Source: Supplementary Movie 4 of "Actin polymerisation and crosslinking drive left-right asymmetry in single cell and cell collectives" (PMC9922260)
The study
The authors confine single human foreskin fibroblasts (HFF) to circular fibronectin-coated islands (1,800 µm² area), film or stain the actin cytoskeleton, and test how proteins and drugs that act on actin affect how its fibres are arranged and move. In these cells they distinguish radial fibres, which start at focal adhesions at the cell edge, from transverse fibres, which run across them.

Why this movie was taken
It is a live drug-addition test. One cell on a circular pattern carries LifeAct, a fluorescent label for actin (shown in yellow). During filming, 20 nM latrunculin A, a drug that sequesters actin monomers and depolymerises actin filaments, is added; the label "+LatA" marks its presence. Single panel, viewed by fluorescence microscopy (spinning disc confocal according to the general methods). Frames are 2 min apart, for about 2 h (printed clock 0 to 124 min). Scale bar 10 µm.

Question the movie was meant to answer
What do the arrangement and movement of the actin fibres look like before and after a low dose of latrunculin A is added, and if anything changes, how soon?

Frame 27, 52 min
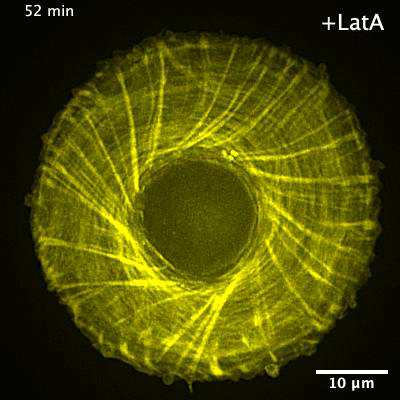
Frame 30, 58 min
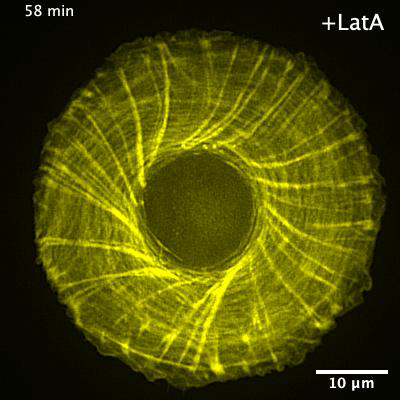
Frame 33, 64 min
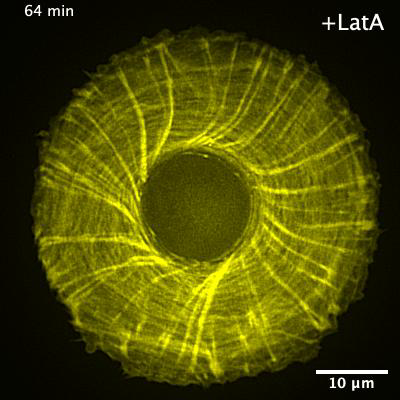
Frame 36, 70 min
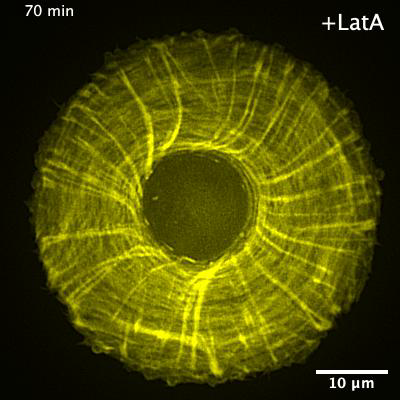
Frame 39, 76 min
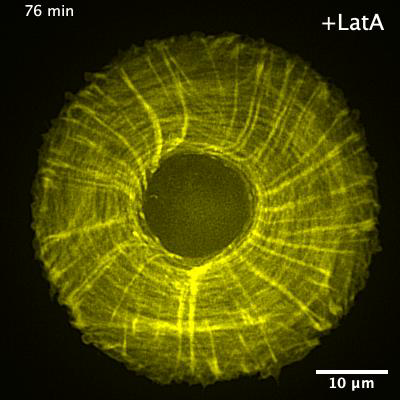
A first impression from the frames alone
Fibres reverse from the outside in: shafts turn first, inner tips stay hooked in the old sense. Seen: outer stretches became radial by about 56-60 min and middles by about 68 min. Upper-left tips kept their counterclockwise hook until about 84-92 min, giving strongly bent fibres of mixed handedness. Inference: the new torque probably acts at adhesions or along the shafts, with perinuclear crosslinks resisting and then yielding, so the central band is unlikely to drive the turn. Part of the order is geometric, because inner parts began with the steepest lean.

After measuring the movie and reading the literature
Reversing actin fibres straighten from the edge inwards
In both filmed cells whose actin whirlpool reversed (drug added in one, washed out in the other), the spoke-like fibres took up the new slant first near the edge and 14 to 17 minutes later near the nucleus, although their inner parts were already sweeping the new way, so a simple inward drift of the fibres could explain the late inner hook; what drives the turn was not tested.

What is untested comes first: nothing in these movies measures force, adhesions or crosslinks, and no fibre was cut or marked. The cause of the turn is therefore inference.

What is seen: in this fibroblast the radial fibres lean one way before latrunculin and the other way two hours later, and they do not swing as straight rods. Mean slant crosses radial at 64 min about 20 µm from the centre and at 78 min about 11 µm from it. Half-change times, which remove the steeper inner starting lean, still differ by 17 min (90% interval 14-20). Six traced fibres run outer to inner where traceable. When the drug is washed out in a second cell (Movie 5), the slant reverses the other way with a 14 min lag (7-23). That is 2 of 2 reversing circular cells; one untreated cell shows no reversal.

The reader proposed that the perinuclear region resists and then yields. Inner parts are not held: between 46 and 58 min they sweep clockwise by 7-18° in five of six fibres, while the shaft near the edge moves at most 2°, and rim spots turn clockwise from about 48 min. In both cells, combined pattern motion takes the new sign before local slant reverses.

A simpler account fits. Actin drifts inwards at about 0.2-0.25 µm/min. A fibre fed from the edge and carried inwards keeps a record of earlier shear. A model with one global sign change and this drift reproduces the crossing times within a few minutes in both cells. Because motion was measured on the same fibres, this shows sufficiency only.

Against it: in Movie 5 the motion turned inside first, by about 9 min, though timed partly across blank frames; the main cell shows no such lead. Transverse fibres alone seem to turn outside first in the main cell. The innermost turn is sharper than modelled, so some local release is possible. A central drive is thus not excluded.

The paper reports reversal and plots slant against distance only for populations (Figs 3, Supplementary 8). Fig. 7 shows alpha-actinin1 is needed for full reversal, but not where. Jalal 2019, the nearest paper opened, describes tilt turning flow into swirl, without reversal timing. What is left as new is the edge-to-nucleus lag; Tee 2015 and the Li and Chen models were not available. A deciding test is photobleached marks on fibres and arcs during reversal, with and without cut inner ends.

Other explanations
1. Perinuclear crosslinks hold inner ends, then yield (reader). For: sharp innermost flip at 78 min. Against: inner parts already move clockwise from 46-58 min in 5 of 6 fibres; a model held until 76 min fits worse (rms 11.5 versus 6.5°). Fig. 7d: alpha-actinin1 knockdown weakens latrunculin reversal (-11.8 to -2.4°), not what a pure brake predicts, but this is cell-wide and static. Main cause 10%; small local contribution about 30%.
2. New drive starts outside and spreads in. For: transverse channel. Against: a 12 min spread over-predicts the lag (rms 7.8°); Movie 5 motion is inside-first. 15%.
3. Central band drives first. For: inside-first combined motion in Movie 5 (1 of 2 cells). Against: no inner lead in the main cell; model rms 8.7° with too small a lag. 15%. So the reader's claim that the centre is unlikely to drive is not established.
4. Starting geometry only: rejected, half-change times differ by 17 and 14 min.
5. Straight rods swinging about adhesions: would cross zero together; rejected.
6. Drift, focus or splice: rejected as main cause (mirror repeat in Movie 5). Shrinkage of the dark nuclear disc at 40-80 min could affect the innermost band.

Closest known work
Nearest opened: PMC6432717 (Jalal 2019). Same: radial fibres grow inwards from adhesions, which may induce the tilt; tilt converts centripetal flow to swirl; latrunculin gives clockwise swirl in keratinocytes. Different: no reversal within a cell and no timing along the radius in the passages read.
PMC9922260 (source, opened): same reversal and static tilt-distance curves; no timing along the radius.
PMC12387757 (opened): sinistral microtubule shape can arise when filaments extend from a centre and the centre rotates, the same shape-from-motion idea; Caco-2, no reversal.
PMC10942803 and PMC4714978: abstracts only; latrunculin-switched myoblast chirality, and centripetal arc flow.
Left as new: the measured 14-17 min edge-to-nucleus lag of slant in two reversing cells, and that an inward-drift model suffices. Tee 2015 and Li and Chen (refs 11, 39, 40) did not come up in searches and were not read, so novelty is provisional.

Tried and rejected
Automatic unseeded fibre tracing jumped between fibres; replaced by corridor traces, unreliable inside 90 px after about 76 min. Early flow without averaging was noisy before 30 min. Blank title frames in Movie 5 gave meaningless values and were removed. Movie 5 flow at 64-77 min is noisy near zero. Pivot-only model did not complete reversal. Orientation-split flow: fibre channel read zero correctly on synthetics with arcs moving and fibres still, arc channel over-read 10-55%, so only its sign is used. The claim of simultaneous motion reversal at all radii was tested in Movie 5 and withdrawn as a general claim.

